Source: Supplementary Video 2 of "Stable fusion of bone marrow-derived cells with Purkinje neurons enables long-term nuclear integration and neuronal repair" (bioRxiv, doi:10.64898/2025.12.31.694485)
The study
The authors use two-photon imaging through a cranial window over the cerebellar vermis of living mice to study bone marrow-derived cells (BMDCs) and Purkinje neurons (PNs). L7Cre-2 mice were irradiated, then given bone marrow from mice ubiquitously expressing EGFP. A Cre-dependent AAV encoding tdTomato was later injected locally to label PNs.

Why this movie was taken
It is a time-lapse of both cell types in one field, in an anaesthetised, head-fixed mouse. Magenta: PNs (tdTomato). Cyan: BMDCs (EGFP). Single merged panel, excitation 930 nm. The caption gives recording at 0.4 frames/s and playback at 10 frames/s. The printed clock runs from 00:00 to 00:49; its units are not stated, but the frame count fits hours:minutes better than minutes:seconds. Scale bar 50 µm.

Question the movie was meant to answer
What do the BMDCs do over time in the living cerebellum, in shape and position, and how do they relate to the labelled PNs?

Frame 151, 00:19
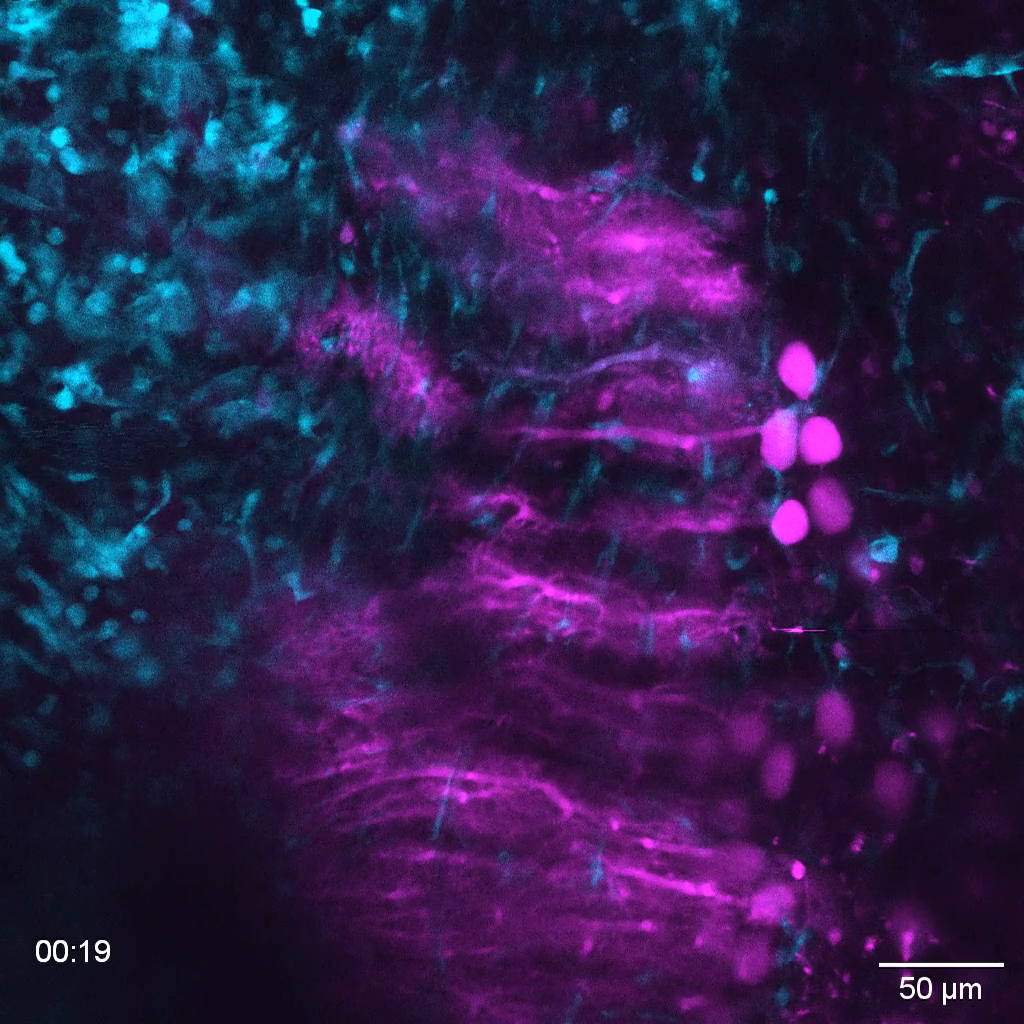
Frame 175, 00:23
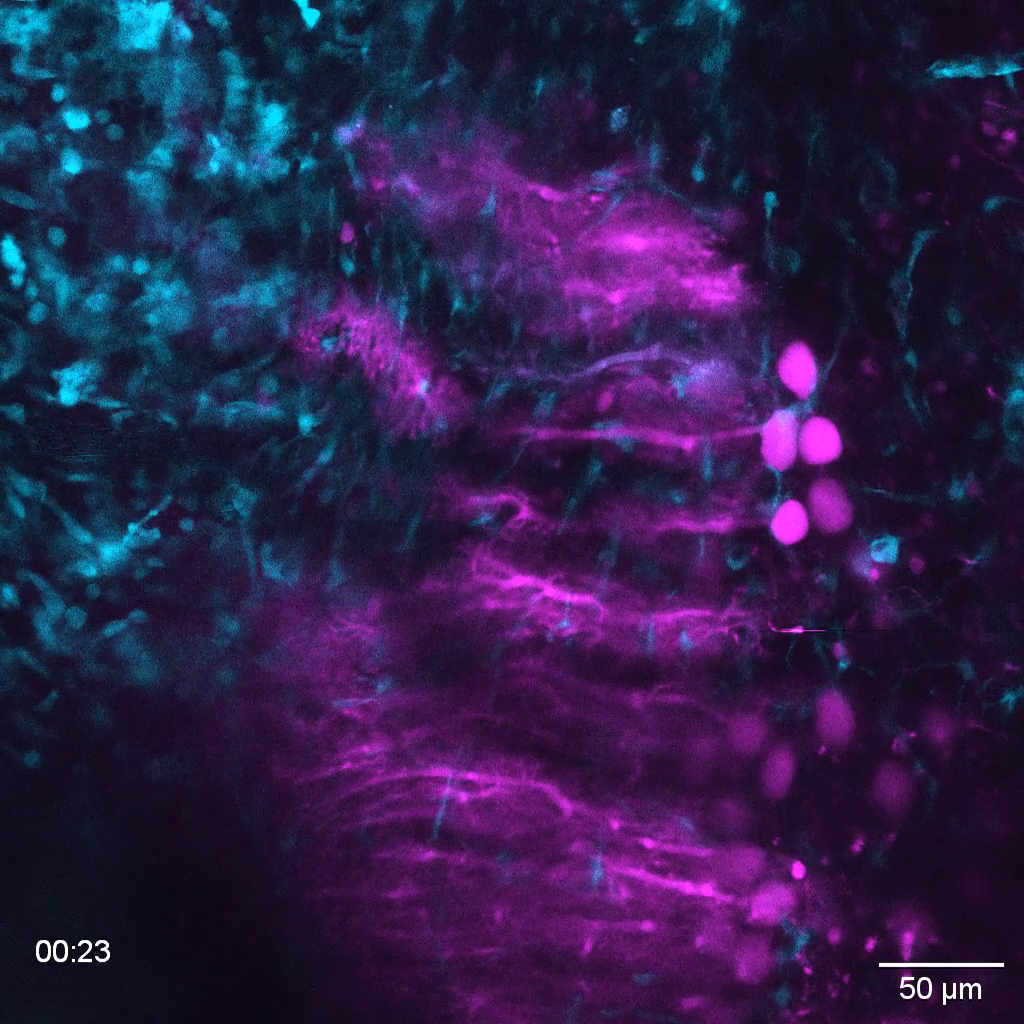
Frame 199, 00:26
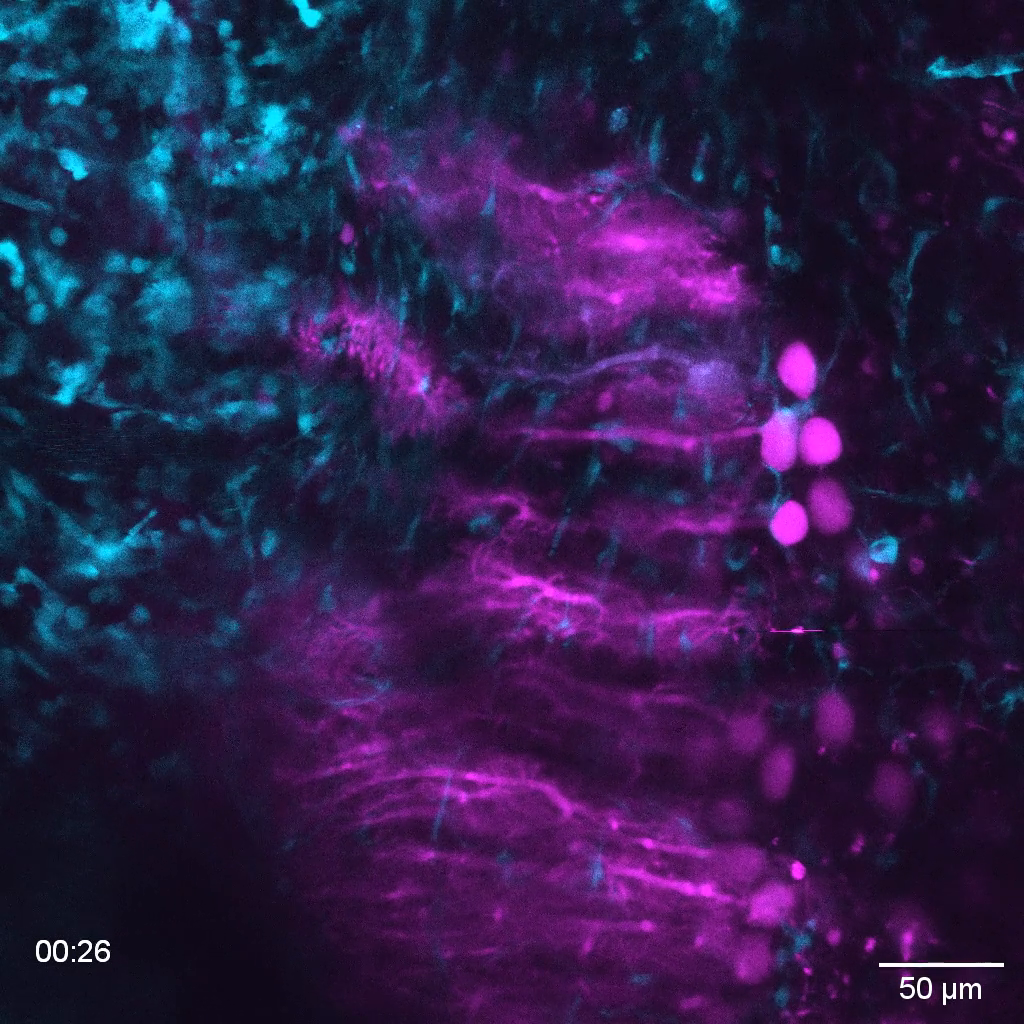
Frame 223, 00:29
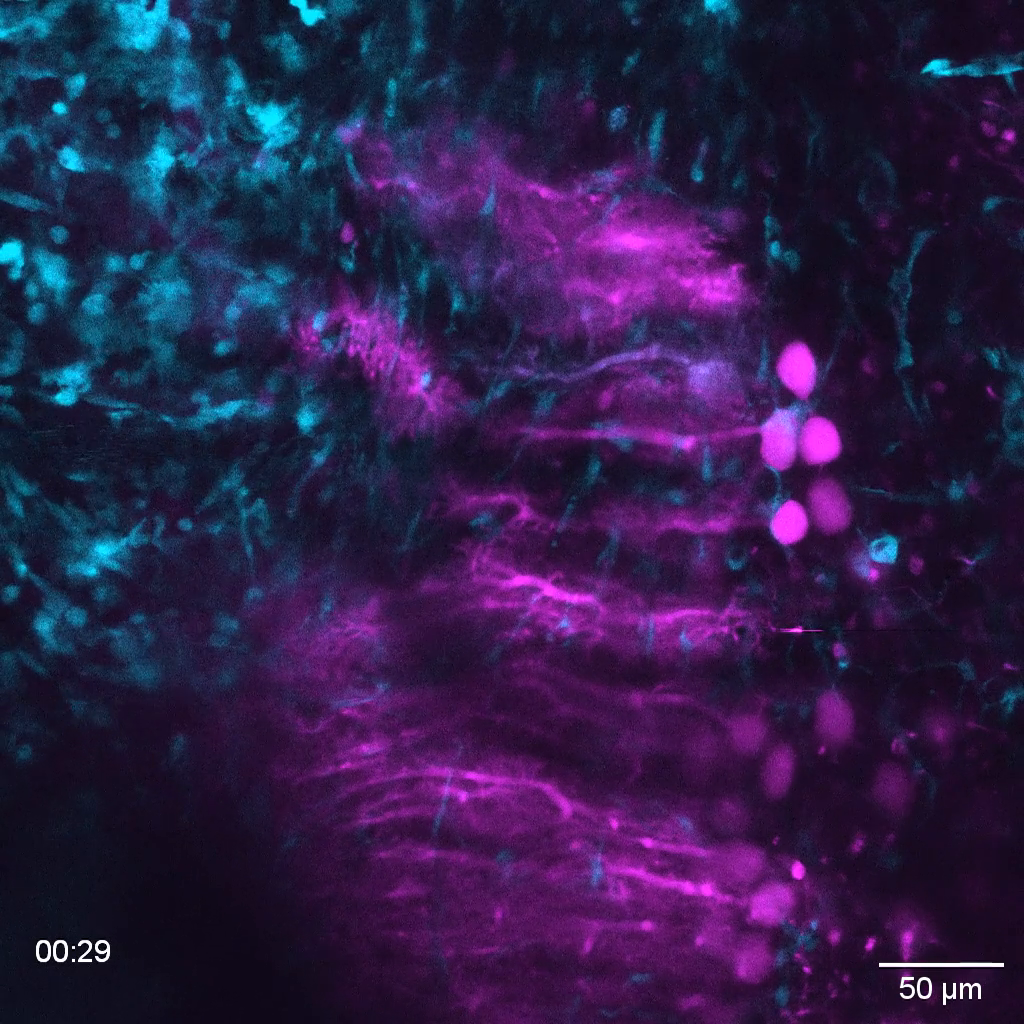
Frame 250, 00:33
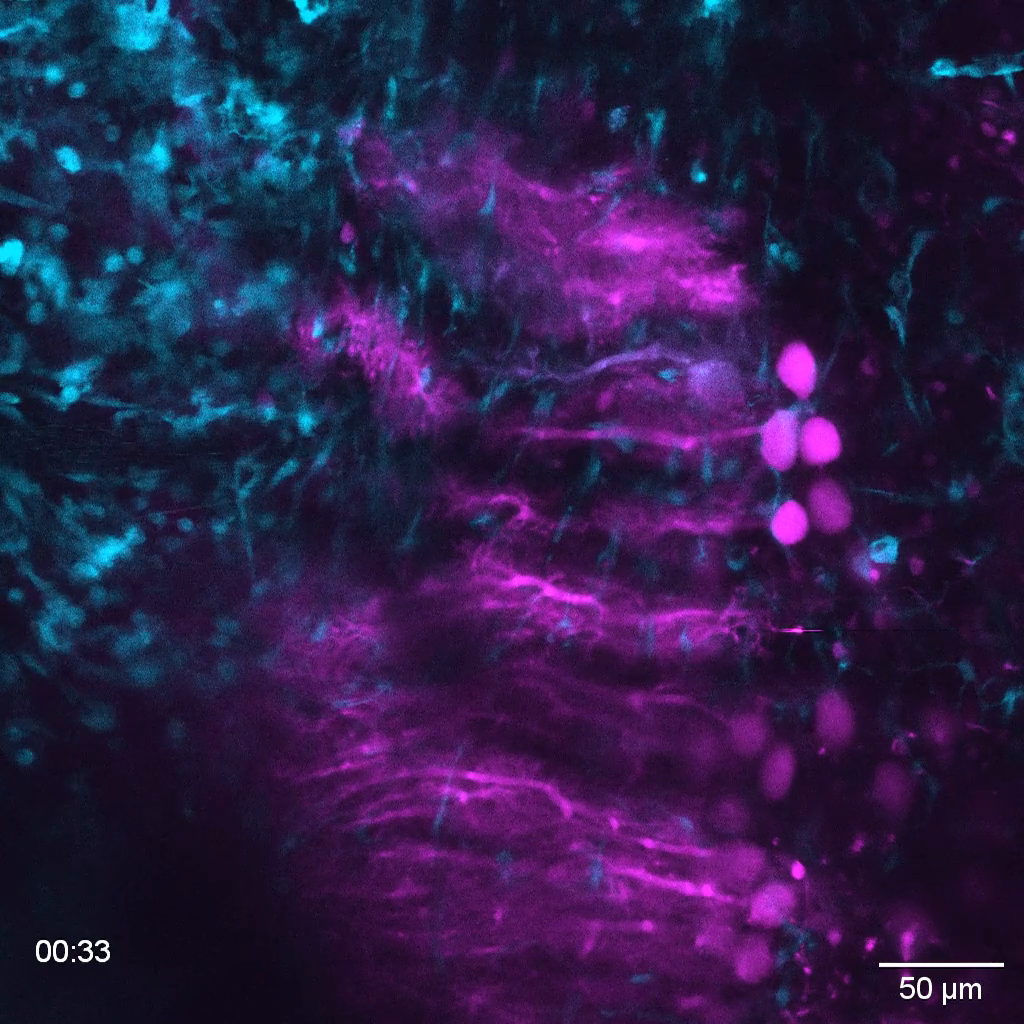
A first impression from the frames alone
EGFP travels around one Purkinje soma in sequence, as if a BMDC circled the cell. Seen: EGFP runs down the top soma, caps the pole of the middle soma, clears, then reappears on its lower flank, moves under it, enters the cleft and rejoins the web in the gap. The soma keeps its outline. Inference: one BMDC may circumnavigate a neuron, or several may use the same perisomatic route in turn. The soma's temporary EGFP tint is better explained by a cell over or under it than by uptake. Microglia wrapping Purkinje somata is known; a full circuit of one soma would be a different behaviour.

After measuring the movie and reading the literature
Donor marrow material circles one Purkinje neuron
In a living mouse cerebellum, a compact green patch belonging to bone-marrow-derived cells, either a small cell or the mobile tip of a larger one, was seen once to travel right round the edge of one Purkinje cell body and return to where it began, in about 17 minutes by the movie's clock.

The first reader proposed that EGFP travels round the middle Purkinje soma of a cluster as if a donor cell circled it. Two tests that the cell claim needs, depth and cell identity, cannot be run: there is one plane and one donor colour. The motion itself is confirmed, once: 1 of 4 somas measured here, and 0 of 9 in Videos 1 and 3.

The movie holds 125 distinct images, each shown three times. After removing the tdTomato share of green, a compact mass slides down the top soma, enters the gap and caps the middle soma by frames 199-210. It then goes anticlockwise: sites peak at upper left 229, left 247, lower left 265, bottom 274, lower right 289, cleft 319, upper cleft 331. The path covers 300 degrees in 16.6 min by the clock, about 3.8 um/min; none of 200 time-shuffled surrogates turned so far. The last 60 degrees is hidden in a permanent EGFP web at the pole.

Two weak joins were tested. Across the lower face there is one object, moving at most 2.6 um per image. At the upper left, beside the dendrite root, a strict tracker loses the mass for one image and then jumps 6.4 um, but signal passes through the sites between while nothing is seen entering from the left.

Some results count against a single cell. A faint patch lies at the lower right before the mass arrives. Integrated signal varies more than tenfold, as depth changes or exchange of material would give. The mass is only 5-8 by 4-5 um at half-maximum, small for a microglia-like body. It may be the bulb of the cell resident at the pole. One continuous structure: 0.75. A whole circling cell: 0.4.

Drift, focus and splicing do not explain it. Uptake or fusion is unlikely, because the signal moves off, whereas fused neurons fill and stay filled.

The authors show this event: Fig 1C ix-xvi marks pole, lower right, cleft and pole, without the left and bottom legs. The text says only that motile cells visit and contact several neurons. The nearest paper opened, PMC12782555, reports myeloid cells going soma to soma and enveloping them in prion-infected slices. What is left as new is a full one-way circuit of one soma in vivo. Stated frame intervals conflict, so speed is uncertain; order and direction are not. Fast volumes with multicolour donors would settle identity.

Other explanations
(1) Mobile bulb or process tip of a cell resident at the pole: 0.35. For: small size, permanent web, faint EGFP down the right side of the soma face with a patch at the lower right before the mass arrives, return to the same place. Against: no in-plane tether behind it; the left flank clears. An out-of-plane tether is not excluded.
(2) Two or more cells or processes in turn: 0.2. For: the early lower-right patch, and a stronger signal in the right leg than the left. Against: smooth handoff across the lower face, steps at most 2.6 um with one object, and no entry from the left.
(3) Drift, focus or splicing: under 0.03.
(4) EGFP entering the neuron: under 0.03; the signal is local and moves off. Fused neurons in Fig 3 fill evenly and stay filled for weeks.

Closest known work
Nearest opened: PMC12782555 (eLife 2026; its preprint PMC12157537 not opened). Reactive EGFP+ myeloid cells in slices of prion-infected mouse cortex move from soma to soma ('kiss-and-ride'), shuttle between two or three somas and partly or fully envelop them. Same: mobile myeloid cells touching somas in turn. Differs: ex vivo, cortex, 5-min interval, and no full circuit in the passages read. Left as new: one continuous one-way circuit of a single soma, in vivo, by donor-marrow-derived EGFP.
PMC10198441 (opened): cites Stowell 2018 for mobile cell bodies and Purkinje soma wrapping by cerebellar microglia in vivo; no circuit in the passages read. Stowell 2018 was not found in search and not opened.
PMC13365027 (opened): mobile microglia in aged slices; no circling in the passages read.
PMC6284018, PMC5954067, PMC4201757: abstracts only; marrow-derived brain macrophages, and fusion with Purkinje cells.

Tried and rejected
A greedy tracker on a narrow margin band lost the mass at the bottom (frame 275) and gave R2 0.69 and 1.3 um/min; it locked onto residue at the lower left, so a wider band and global path were used. An early rigid-velocity search gave 21.3 for the event, against 16.8 as the maximum of 60 shuffled nulls and at most 2.7 in earlier windows. A figure of eight round the top soma was tested: the frame 1-60 mass fades at the left and no link to the frame 94-210 mass is seen. Tests that cannot be run here: depth and cell identity (no z-stack of this event, one donor colour).

